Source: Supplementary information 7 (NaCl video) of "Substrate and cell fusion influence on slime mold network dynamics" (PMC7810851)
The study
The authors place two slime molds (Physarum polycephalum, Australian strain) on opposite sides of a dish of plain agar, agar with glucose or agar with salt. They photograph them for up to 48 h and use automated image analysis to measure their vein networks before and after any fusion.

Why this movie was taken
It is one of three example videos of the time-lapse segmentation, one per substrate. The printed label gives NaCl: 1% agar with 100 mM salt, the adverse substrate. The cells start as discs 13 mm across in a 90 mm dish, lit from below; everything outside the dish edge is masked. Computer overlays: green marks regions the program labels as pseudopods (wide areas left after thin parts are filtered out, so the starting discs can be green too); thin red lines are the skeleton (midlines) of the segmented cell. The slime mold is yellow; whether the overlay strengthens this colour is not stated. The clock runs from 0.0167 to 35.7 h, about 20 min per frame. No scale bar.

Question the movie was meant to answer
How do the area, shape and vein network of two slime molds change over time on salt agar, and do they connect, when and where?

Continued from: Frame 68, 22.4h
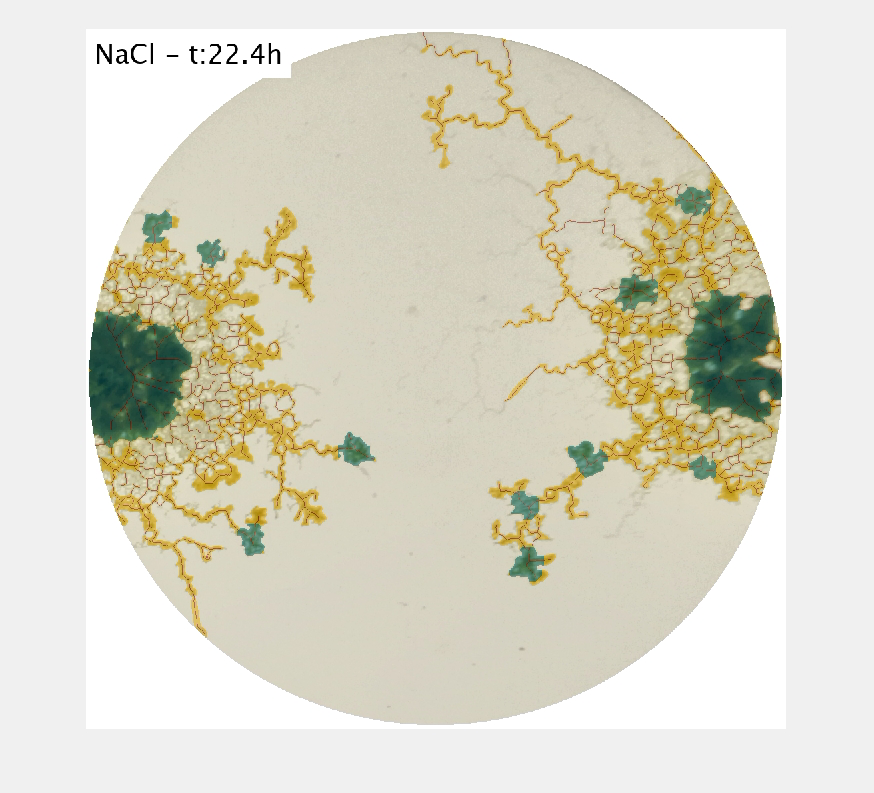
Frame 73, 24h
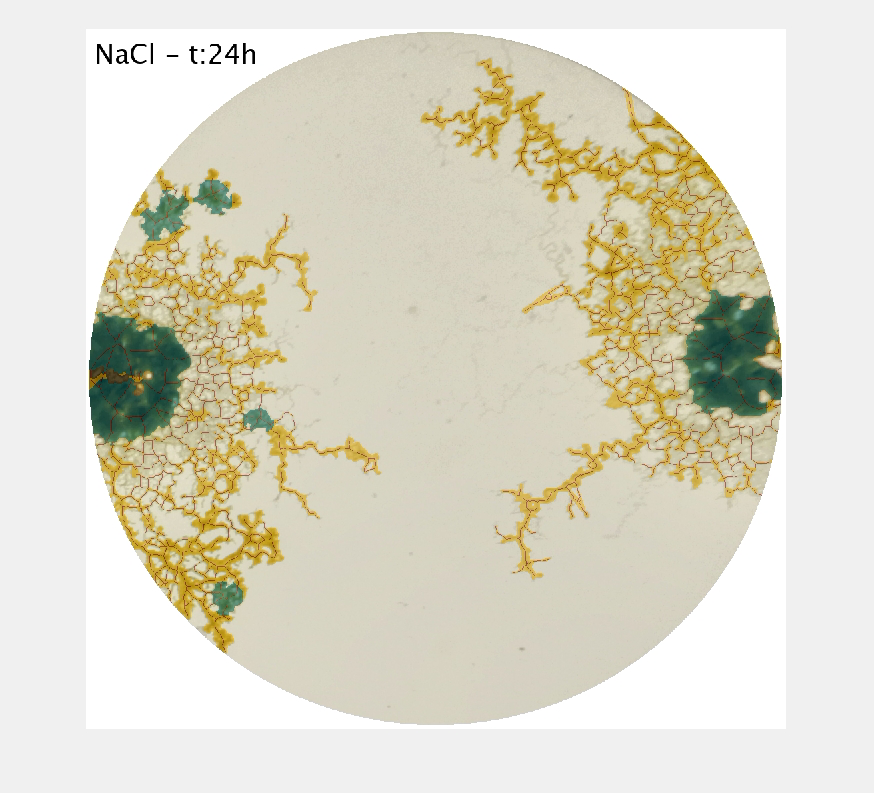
Both plasmodia are redeploying cytoplasm: long branches facing the gap thin, while fronts along the dish wall surge. The left-hand cell's lower flank gathers into a pseudopod by 23 h, then extends thick branching fingers about 10 mm along the wall by 23.7 h, and its upper flank pushes about 5 mm up the wall. Its disc stays as dark as before, so nothing shows that this starting mass is emptying to supply them. Its inner finger gains about 2 mm, mostly by 23 h, but loses its broad tip, and neighbouring fingers thin.

The right-hand cell's retreat was selective. Its inner parallel branch empties by 24 h, yet the vein toward the wall, after losing its farthest tips, thickens and sprouts side branches, while the mesh spreads along the upper wall. Contraction probably drove recovered cytoplasm outward along this route. The lower inner branch shrinks to a slender strand, so its lobes failed.

The gap stays at 14–16 mm without contact; competition for cytoplasm probably stalls the approach.

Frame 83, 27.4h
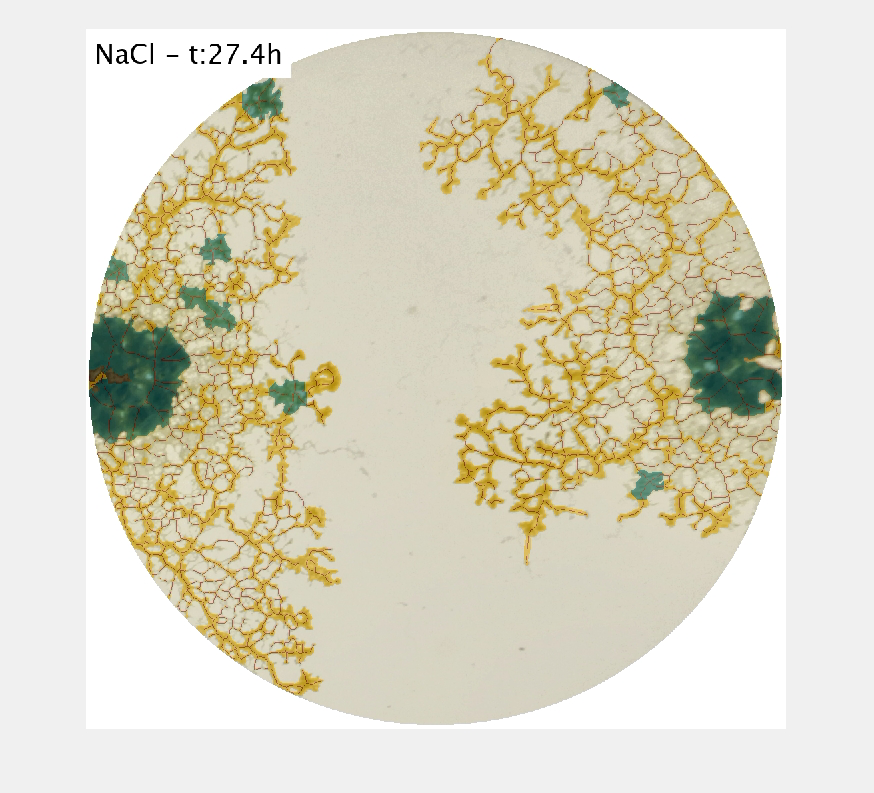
Both plasmodia are in a new burst of expansion, pushing thick branches out and then thinning them into looped networks. The left-hand cell surges first: its upper front advances about 10 mm along the wall by 24.7 h, then extends only a few millimetres while its fingers become a mesh with one sturdier vein. Cytoplasm probably drains from the sheet into the best-fed channels. Its lower front creeps about 13 mm along the wall.

In the right-hand cell, the upper vein sprouts into a broad thicket of branches by 26 h. The lower flank swells by 24.7 h, and from about 25.7 h a broad fan grows out along its old inner strand, fastest after 26.4 h. I wrote that lobes there had failed; the tips had, but the route recovered, probably by renewed supply.

Meanwhile, the left-hand cell's long inner finger withers to a faint trace as fresh lobes sprout near its base. As it withdraws, the narrowest gap shifts to the upper fronts, widening to about 18–19 mm by 25.7 h; it returns to about 16 mm at 27.4 h as the fan approaches, still without contact.

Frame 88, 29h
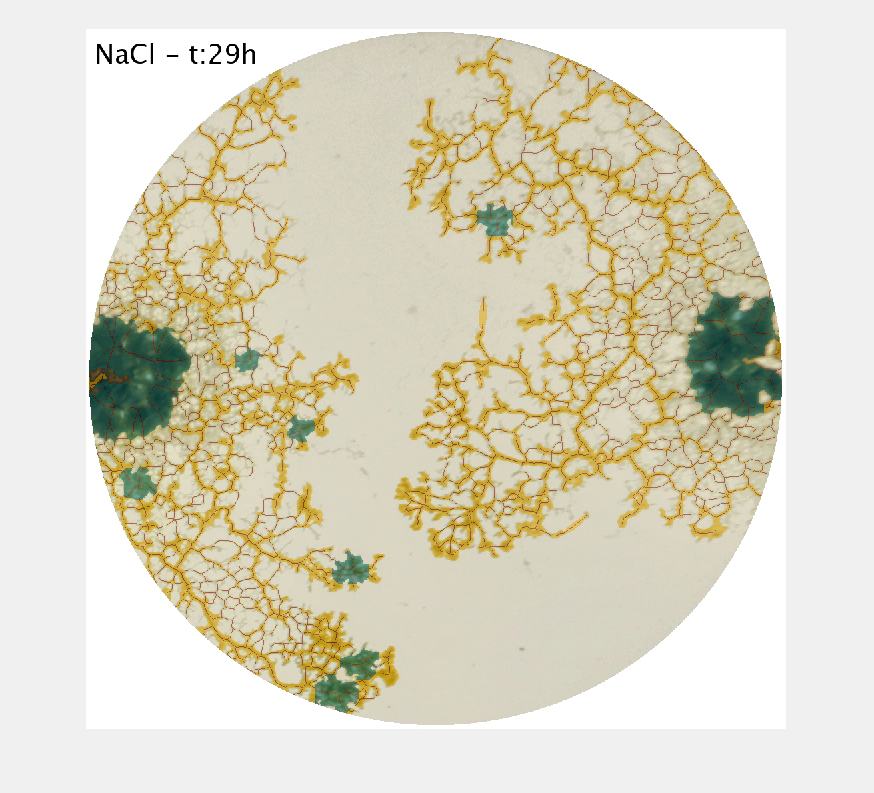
Both plasmodia are putting cytoplasm into their lower fronts while thinning older networks, and this brings them closer than before. The right-hand cell's fan stalls until about 28 h, surges roughly 7 mm inward by 28.7 h, then nearly stops. As it advances, the fan opens into a looped mesh, while fewer, clearer veins link it back toward the disc. Pressure probably fills the front in a pulse before flow concentrates in the best channels.

The left-hand cell follows: its finger above the wall front gains about 5 mm after 28 h, and the wall front about 10 mm, half of it in the last 20 minutes, as a thick pseudopod. Meanwhile its upper network loses fine strands and its fingers thin, so contraction may be shifting cytoplasm downward. The right-hand cell's upper mesh also coarsens, leaving probable slime traces.

The gap shrinks from 16 to about 5 mm, without contact. Because the left-hand cell's biggest surge follows the wall, attraction remains unproven.

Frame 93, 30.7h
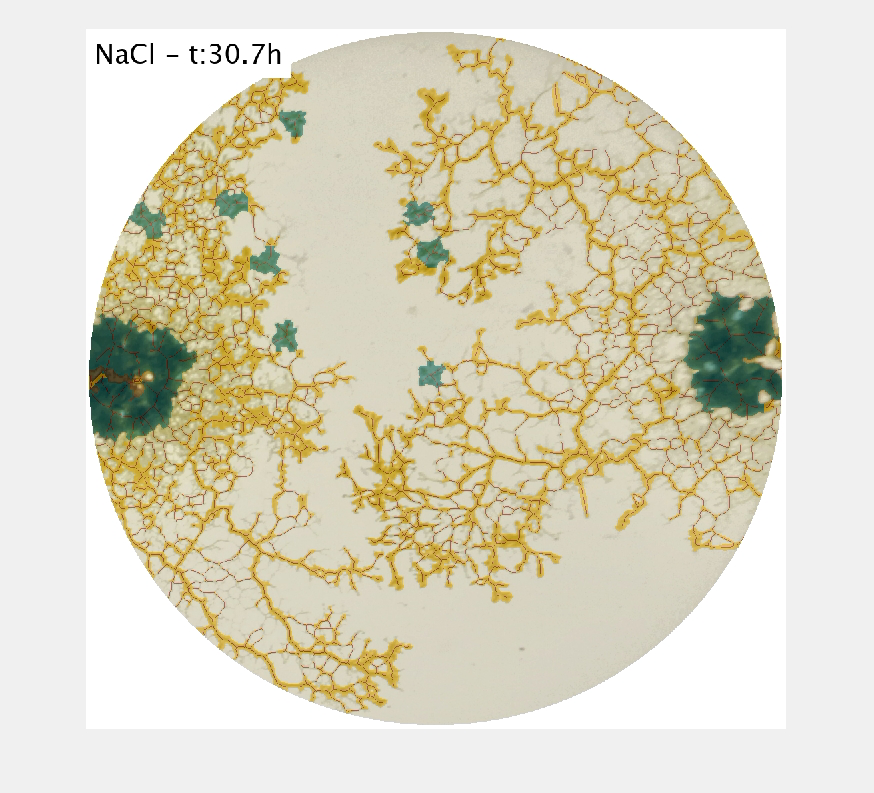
The two plasmodia have made their first apparent contact. From 29.7 to 30 h the right-hand cell's lower fan surges about 4 mm, bringing its margin against the tip of the left-hand cell's finger, which itself barely advances. They still touch or nearly touch at 30.7 h, but the link has thinned since 30 h, and overlapping outlines do not prove membrane fusion; no sturdy vein crosses the junction. The fan also spreads well above and below the finger, so the meeting fits broad exploration; short-range sensing remains possible.

In the left-hand cell, the downward shift I proposed has reversed. From 29.7 h its upper mesh thickens along the wall, then toward and around the disc, with new lobes on the inner margin. Meanwhile the lower wall front stalls and the mesh behind it empties, leaving one sturdy vein. Cytoplasm has probably been pumped back upward, perhaps supplemented by the disc.

The right-hand cell's upper front also advances about 4 mm, while strands within its lower fan disappear, leaving probable slime traces.

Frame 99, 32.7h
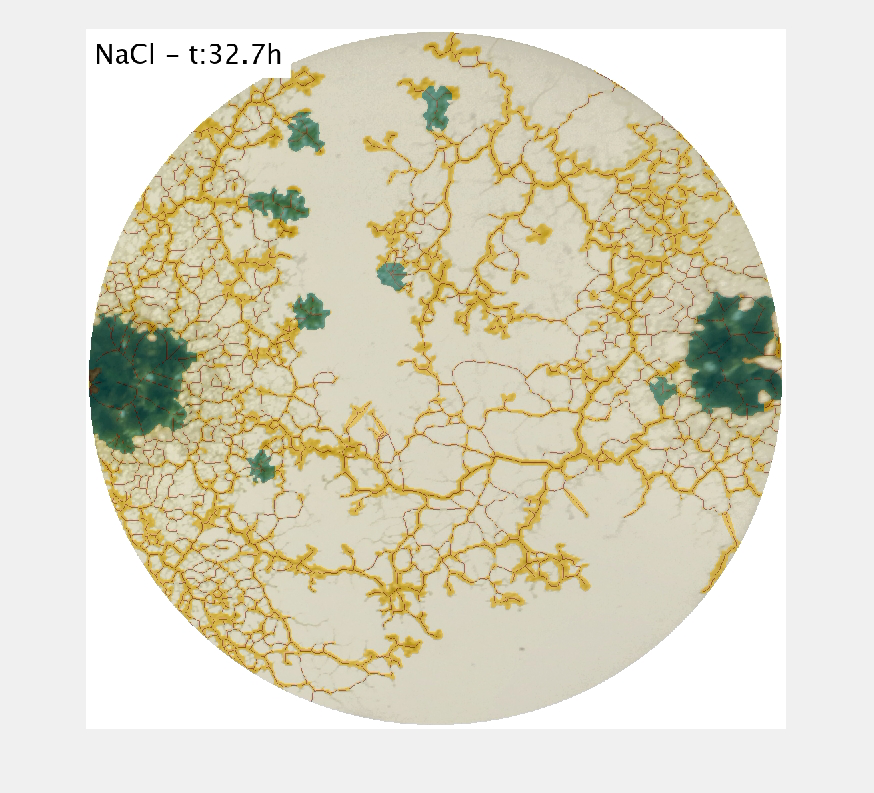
The two plasmodia have very probably fused. The first touch fails before it holds: the link at the left-hand cell's lower finger parts by 31 h, and by 31.4 h its tip is only a faint trace, while the fan pushes a thick new lobe beside it. By 31.7 h strands rejoin the two, and one becomes a sturdy, continuous link by 32.4 h. Higher up, the left-hand cell's inner lobe and a branch of the fan extend toward each other across about 2.5 mm, nearly touch at 31.4 h and are joined by 31.7 h. This junction widens, and by 32.7 h a vein runs from there into the right-hand cell's main trunk, while much of the fan's surrounding mesh empties. This is what joined membranes and flow through the new route would produce, but neither flow nor cytoplasmic mixing is visible.

In the left-hand cell, cytoplasm seems to return downward: its lower wall mesh thickens by 31.7 h, then slims, while the upper mesh coarsens. A straight vein then emerges in the upper mesh and its finger surges about 6 mm after 31.7 h, probably fed through it. Exploration therefore continues after contact, as it does along the right-hand cell's upper inner margin.

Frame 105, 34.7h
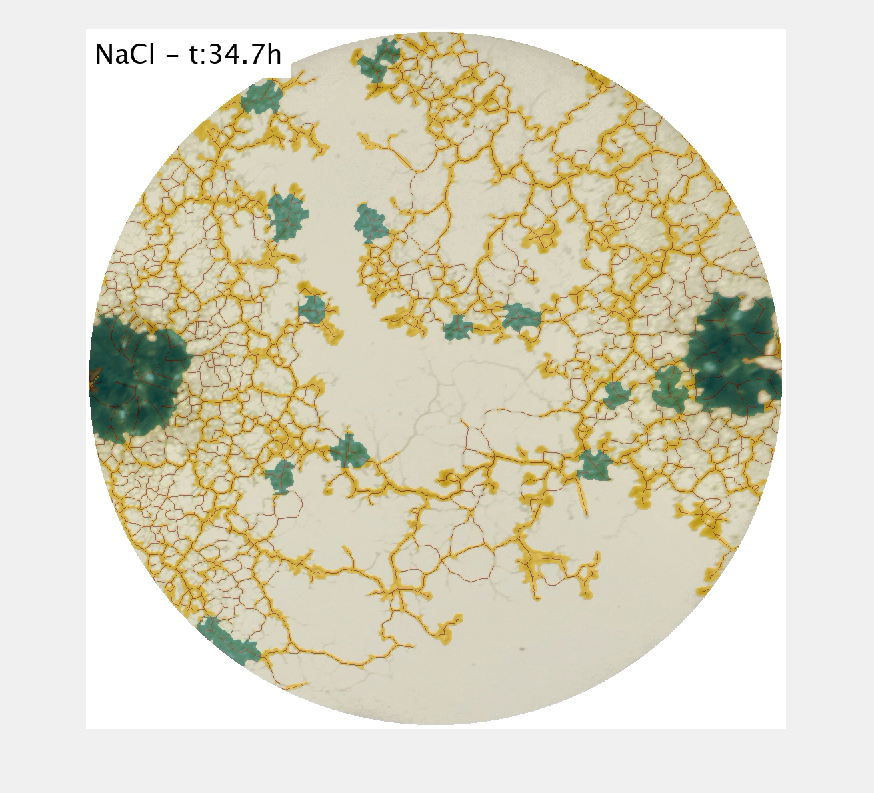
The two plasmodia are consolidating their probable fusion around one main channel. The vein joining the left-hand cell's inner lobes to the right-hand cell's trunk stays continuous throughout, looking sturdiest at about 34–34.4 h, while neighbouring loops thin. By 34 h a sturdy vein within the left-hand cell also links its upper network to this bridge. The loops above it mostly empty in the last 20 minutes, leaving probable slime traces. Flow probably favours the wider tube, although direction and mixing remain unseen. By 34.7 h the bridge is slimmer and knobbly with new side lobes, so cytoplasm may be leaving it. The first, lower contact survives as thinner strands.

Cytoplasm also seems to be returning to exploration. The right-hand cell's upper inner fingers swell into a looped crescent, mostly by 33.7 h, but drop their thin link to the mesh below. Its upper-wall front advances about 8 mm, and after 34 h new lobes emerge below its disc. The left-hand cell's lower wall mesh keeps emptying. Higher up, about 4 mm of agar still separates the cells, so fusion has not redirected all growth toward the partner.

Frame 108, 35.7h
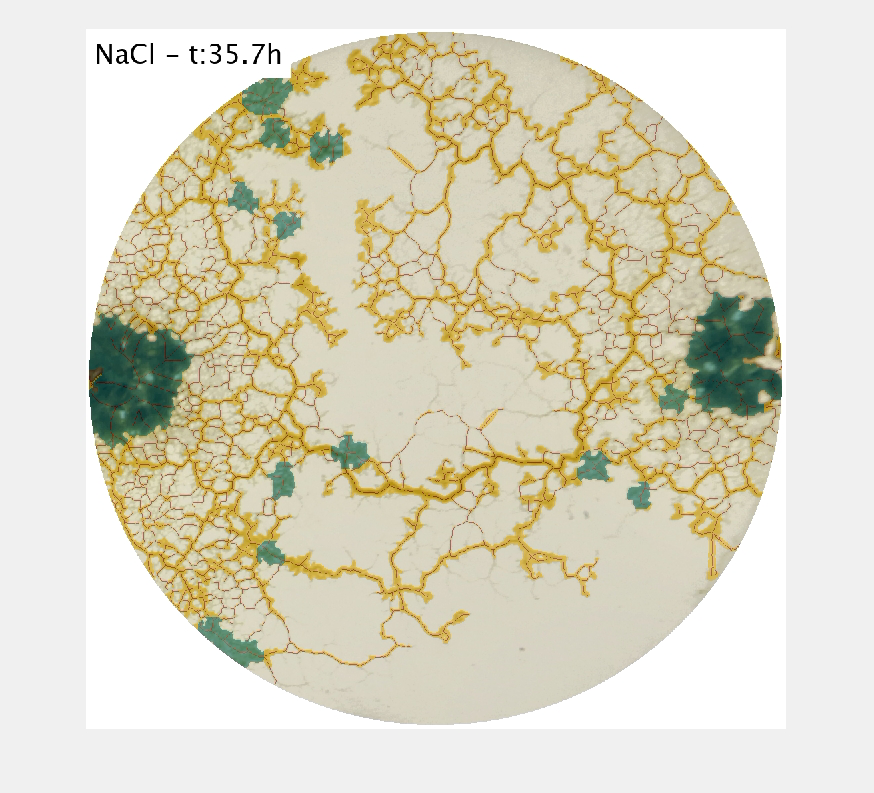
The two plasmodia now look like one connected transport system, and the bridge has become a main vein. The slimming I took for cytoplasm leaving was brief: the bridge thickens again, most clearly at 35.7 h. The right-hand cell's trunk thickens too, and the left-hand cell's vein from its upper network to the bridge, slimmer at 34.7 h, is sturdy again by 35.4 h. Sustained flow probably widens this whole route, strengthening the case for fusion, though mixing remains unseen. The lower contact also survives, with its left-hand strand thicker by 35.7 h.

Growth and withdrawal continue elsewhere. The left-hand cell's upper front swells into a broad pseudopod by 35 h, advances about 3 mm, then opens into mesh by 35.7 h. A thin right-hand branch appears to touch it at 35 h, but its tip empties by 35.4 h, so no lasting link forms. The right-hand cell's inner crescent thins while extending one slender finger. The movie ends with about 4 mm of agar between the upper fronts.

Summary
Each plasmodium is one giant cell. Contractions, known from other work, drive its cytoplasm into pseudopods, and flow probably keeps well-used veins while weak ones empty. On salt, neither margin moved much for over two hours. Scalloped edges appeared around 3 h, coherent fronts by 6–8 h, and ragged branching networks from 9.7 h. The right-hand cell led, running about 25 mm along the dish wall between 13 and 16 h, then withdrew many branches between 17.7 and 22.4 h. From 23 h both cells alternated local surges with withdrawal, probably by shifting cytoplasm between fronts, while their thick discs persisted. The lower fan met the left-hand cell's finger at about 30 h, but that link parted by 31 h. By 31.7 h it had rejoined, and a second junction had formed higher up. A vein crossed the second junction by 32.7 h and was a thick trunk at 35.7 h, while neighbouring loops emptied. Both cells kept exploring elsewhere, so joining did not end their separate local growth.

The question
The movie largely answers this. The labelled area doubled by about 8 h, quadrupled by 17.7 h, stayed flat to 24 h, and reached about sixfold by 30.7 h. Shape went from lobes (4.68 h) to crescents (8.35 h) to branching networks (17.7 h), later pruned and regrown. The gap was about 13 mm at 16 h, widened to about 18 mm, and shrank to 5 mm at 29 h. Distances assume a 90 mm visible circle and may be up to a fifth too large. The cells very probably connected: first touch at about 30 h in the lower half of the dish, lasting junctions from 31.7 h, main bridge nearer mid-height, still present at 35.7 h. Mixing of cytoplasm is not visible. In the companion movies, cells met at about 12 h on plain agar and 17 h on glucose, and networks later filled most of the dish, so salt probably delays meeting; one dish per substrate cannot prove it.

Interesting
First, the discs stayed dark for 35.7 h while fronts advanced and withdrew. Salt is unlikely to be the reason, since discs also persist on plain agar and glucose. They may be reserves, or hold leftover food: related work used discs sitting on oat (PMC6817824), which could itself look dark. Confidence is high that the dark mass persists, low on why. Tracking thickness and injected beads in discs with and without oat would test this.

Second, a fan regrew from 25.7 h along a route whose tips had failed. Plasmodia generally avoid their own slime, but on 100 mM NaCl they favoured explored ground, perhaps because mucus buffers the salt (PMC6817824). A surviving vein could also have guided regrowth. Confidence is moderate on the reuse, low on which cause acted here. Severing the vein, or offering slime-coated salt agar, would separate these.

Third, the later contact became the main vein, while the first parted before rejoining as a thinner link, and an apparent touch at 35 h left none. Flow between trunks may select bridges; in unfused networks, the parallel vein with higher relative resistance tends to vanish (PMC10234634). Alternatively, some touches may never fuse membranes. Confidence is moderate. Fluorescently labelling one cell and imaging flow at each junction would show which.

